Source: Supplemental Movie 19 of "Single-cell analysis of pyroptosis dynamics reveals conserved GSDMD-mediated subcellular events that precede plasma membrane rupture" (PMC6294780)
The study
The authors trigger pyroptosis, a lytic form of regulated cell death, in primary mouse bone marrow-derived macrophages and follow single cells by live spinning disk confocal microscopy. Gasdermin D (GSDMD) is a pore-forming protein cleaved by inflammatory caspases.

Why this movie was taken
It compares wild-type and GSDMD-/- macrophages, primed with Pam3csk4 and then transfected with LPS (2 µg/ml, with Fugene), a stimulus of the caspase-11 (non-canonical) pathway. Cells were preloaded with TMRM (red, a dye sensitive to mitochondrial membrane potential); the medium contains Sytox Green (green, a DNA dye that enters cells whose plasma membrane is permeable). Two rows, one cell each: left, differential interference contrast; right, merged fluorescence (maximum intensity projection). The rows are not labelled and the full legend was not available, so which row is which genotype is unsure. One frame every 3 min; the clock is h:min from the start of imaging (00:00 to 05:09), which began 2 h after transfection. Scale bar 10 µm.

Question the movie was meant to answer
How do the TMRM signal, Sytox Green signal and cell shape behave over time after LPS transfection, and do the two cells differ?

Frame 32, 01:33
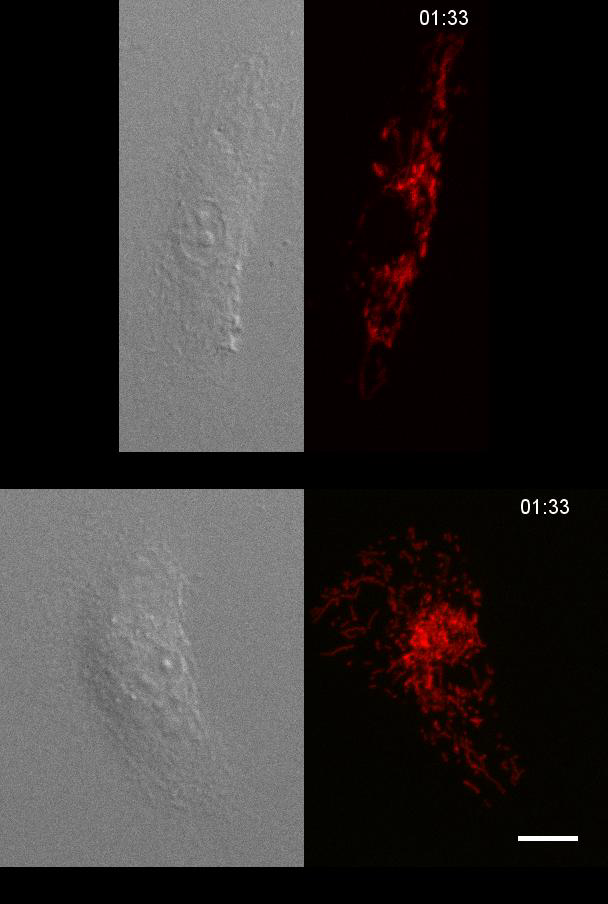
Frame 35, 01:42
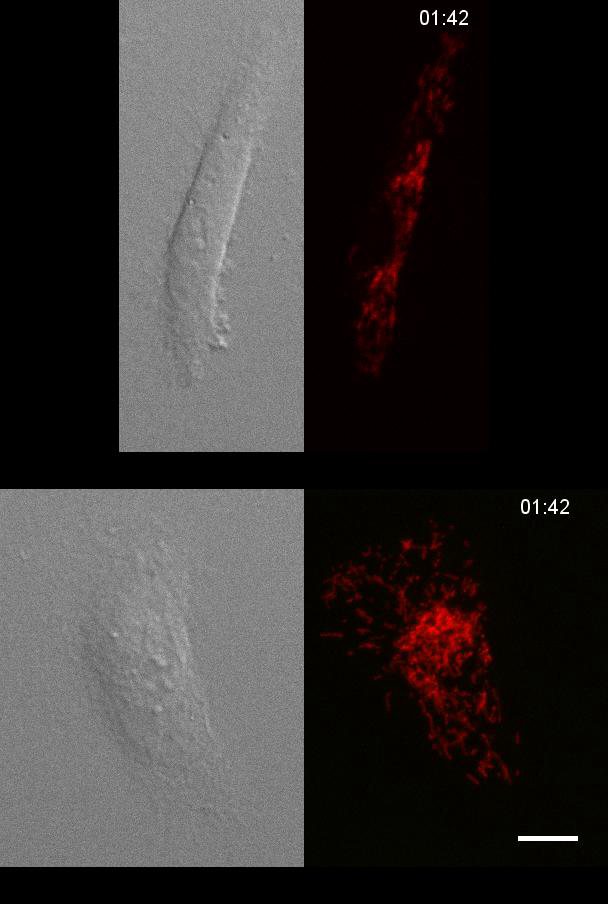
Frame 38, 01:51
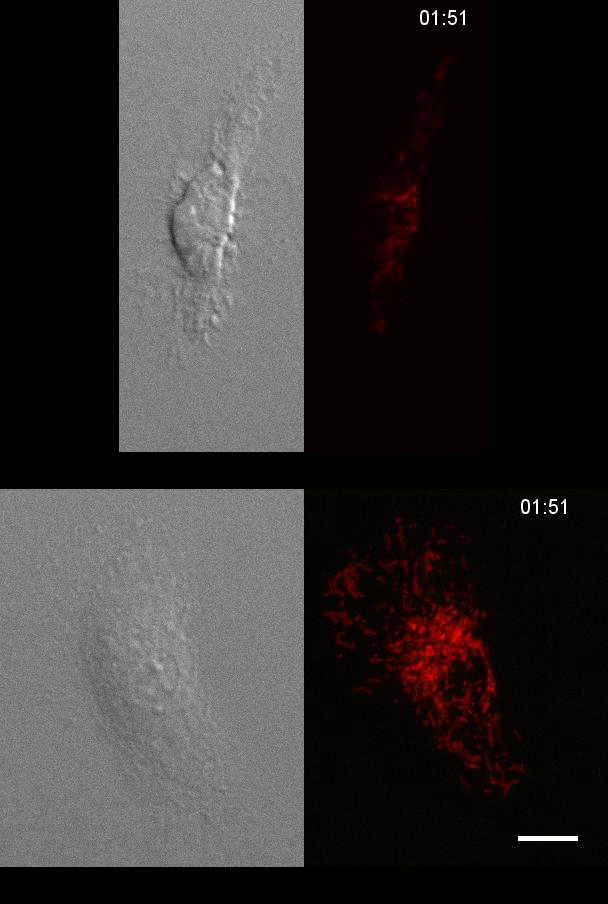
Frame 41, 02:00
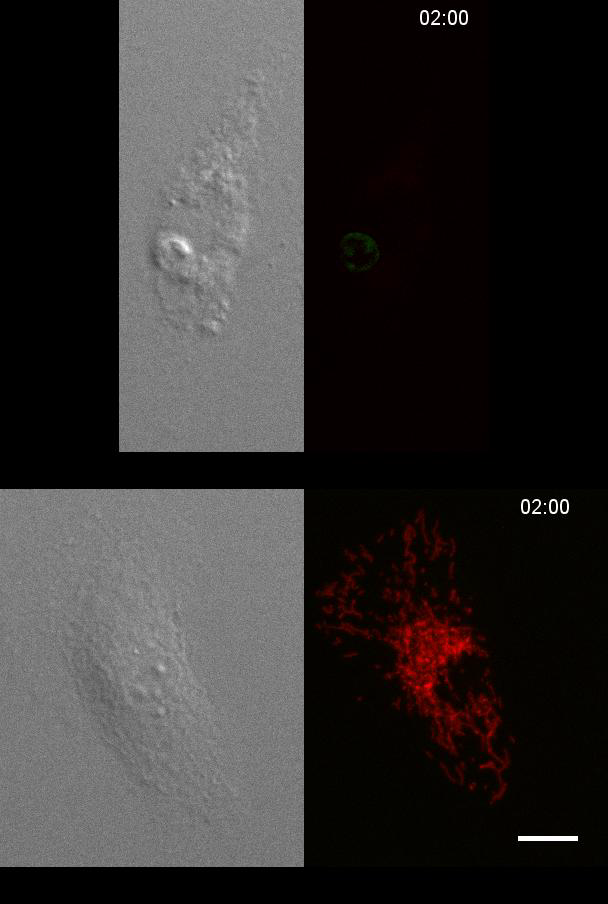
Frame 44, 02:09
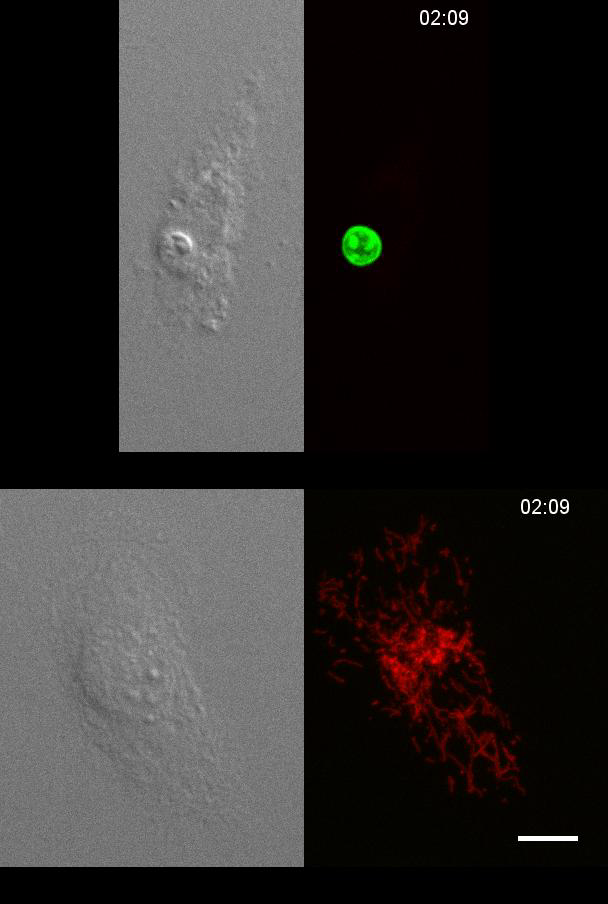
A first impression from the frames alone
TMRM loss runs about 18 min ahead of detectable Sytox Green entry. Frames: TMRM is about a third down at 01:42, about a quarter remains at 01:51 and only haze at 01:57; nuclear Sytox is first visible at 02:00. The cell therefore spends several frames bioenergetically failing while its membrane still excludes this DNA dye. Established: GSDMD pores pass ions and small molecules before lysis, and TMRM also depends on plasma membrane potential. Inference: a prolonged sublytic pore phase, or direct mitochondrial damage, precedes rupture in this caspase-11 response. The second-row cell shows no such collapse. One cell and Sytox detection limits prevent a claim about which membrane fails first.

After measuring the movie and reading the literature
Mitochondria fade 18 minutes before membrane dye entry
In one dying macrophage the mitochondrial voltage dye begins to fade about 18 minutes before a DNA dye can be seen entering the nucleus, and the source paper already shows and counts this, apparently with this very cell.

What cannot be tested comes first: no movie combines TMRM with a plasma-membrane voltage reporter or a small pore-permeant dye, so neither cause nor which membrane fails first can be settled.

The observation is real, in 1 of 1 wild-type LPS cell. The legend identifies the upper cell as wild type. Its total TMRM is at baseline until 01:39, then 69% at 01:42, 29% at 01:51 and 8% at 01:57. Nuclear Sytox appears only at 02:00, even at fifteenfold green gain. The lag is 18 min from the first clear fall but 3 min from near-complete loss. Part of the fall in total signal is retraction of the cell: mean intensity over the TMRM-positive area is still about 54% at 01:51 and 44% at 01:54. The GSDMD-/- cell keeps 104-109% in the same frames and shows no Sytox in any of 104 frames, by a test that finds the upper nucleus.

TMRM loss begins in the frame in which the cell thickens, and ends in the frame in which it collapses, one frame before Sytox is seen. Some of the lag may therefore be detection delay with 10 nM dye.

A lag is clear in 1 of 2 other TMRM movies, about 6-9 min after LeTx. After FlaTox it is 0-3 min, with a doubtful Sytox signal already in the frame of TMRM loss. A fixed 18-min interval is not supported by movies.

An early GSDMD-dependent permeability is the best reading, at about even odds. The paper's plots, 18 wild-type and 29 GSDMD-/- cells, support GSDMD dependence. Against a long ion-flux phase, the steep calcium jump in Movie 18 leads PI by only about 2 min, and the GSDMD-/- cell's Fluo4 also drifts upward. On average TMRM declines before the calcium peak, which leaves room for direct mitochondrial damage.

None of this is new. Figure 8b appears to show this cell; Figure 8f and Supplemental Figure 14b plot the lag, which varies from step-like loss at -18 min to none before dye entry. The text reports loss before lysis and GSDMD dependence, and proposes small pores growing into large ones. DiPeso 2017 found TMRM falling within a minute of Sytox Blue entry, a disagreement this movie cannot resolve. The finding is sound, ordinary for this dataset and already published.

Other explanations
1. Direct mitochondrial damage by GSDMD-N first, about 0.25. For: reported mitochondrial action of GSDMD-N (PMC6459836); TMRM falls before the calcium surge on average (Fig 8d,f); Bcl2 does not stop decay. Against: no frame in this cell with TMRM loss but no shape change.
2. Sytox detection delay (10 nM dye) makes most of the lag, about 0.15. For: with Sytox Blue at 1 uM TMRM fell within a minute after dye entry (PMC5682879); in Movie 8 lag is 0-3 min. Against: ethidium leads Sytox by only 1-2 min in Movie 17 (1 cell, LeTx). It can readily explain the last 3 min.
3. Contraction, focus or bleaching as main cause, about 0.1. For: area falls by half and mean intensity falls less than total; stacks have 5 or 8 planes 2 um apart. Against: mean intensity still falls to 44% and then 20%, structure turns to haze; the lower cell is flat.

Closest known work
PMC6294780 (source, opened): same cell, order, population lags and pore model; nothing material is left as new. PMC5682879 (DiPeso 2017, opened): single mouse macrophages, TMRM and Sytox Blue, GSDMD-dependent; differs: TMRM began dropping within one minute of dye entry and no event preceded it. PMC6459836 (Rogers 2019, passages opened): mitochondrial action of GSDMD-N, LPS-transfected macrophages; no lag measured; it cites a previous study whose described result matches this paper. PMC9943860 (gasdermin A and mitochondria) seen in search only.

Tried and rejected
Hidden early Sytox: none at 15x gain or in nuclear means before f41; same measure finds f41. Red-to-green bleed follows mitochondria, not nucleus. Bleaching: lower cell flat in window, later about 75-80%. Clipping: 0 red pixels at 254 or more in f33-38; green clips from f44 only. Background choice tested. Movie 8 nuclear measure in a check locked on clock digits; redone in checks. Tip-first loss not claimed: retraction explains it. Movie 18 as strong support for early calcium: weakened by measurement in a check (short lead, KO drift).

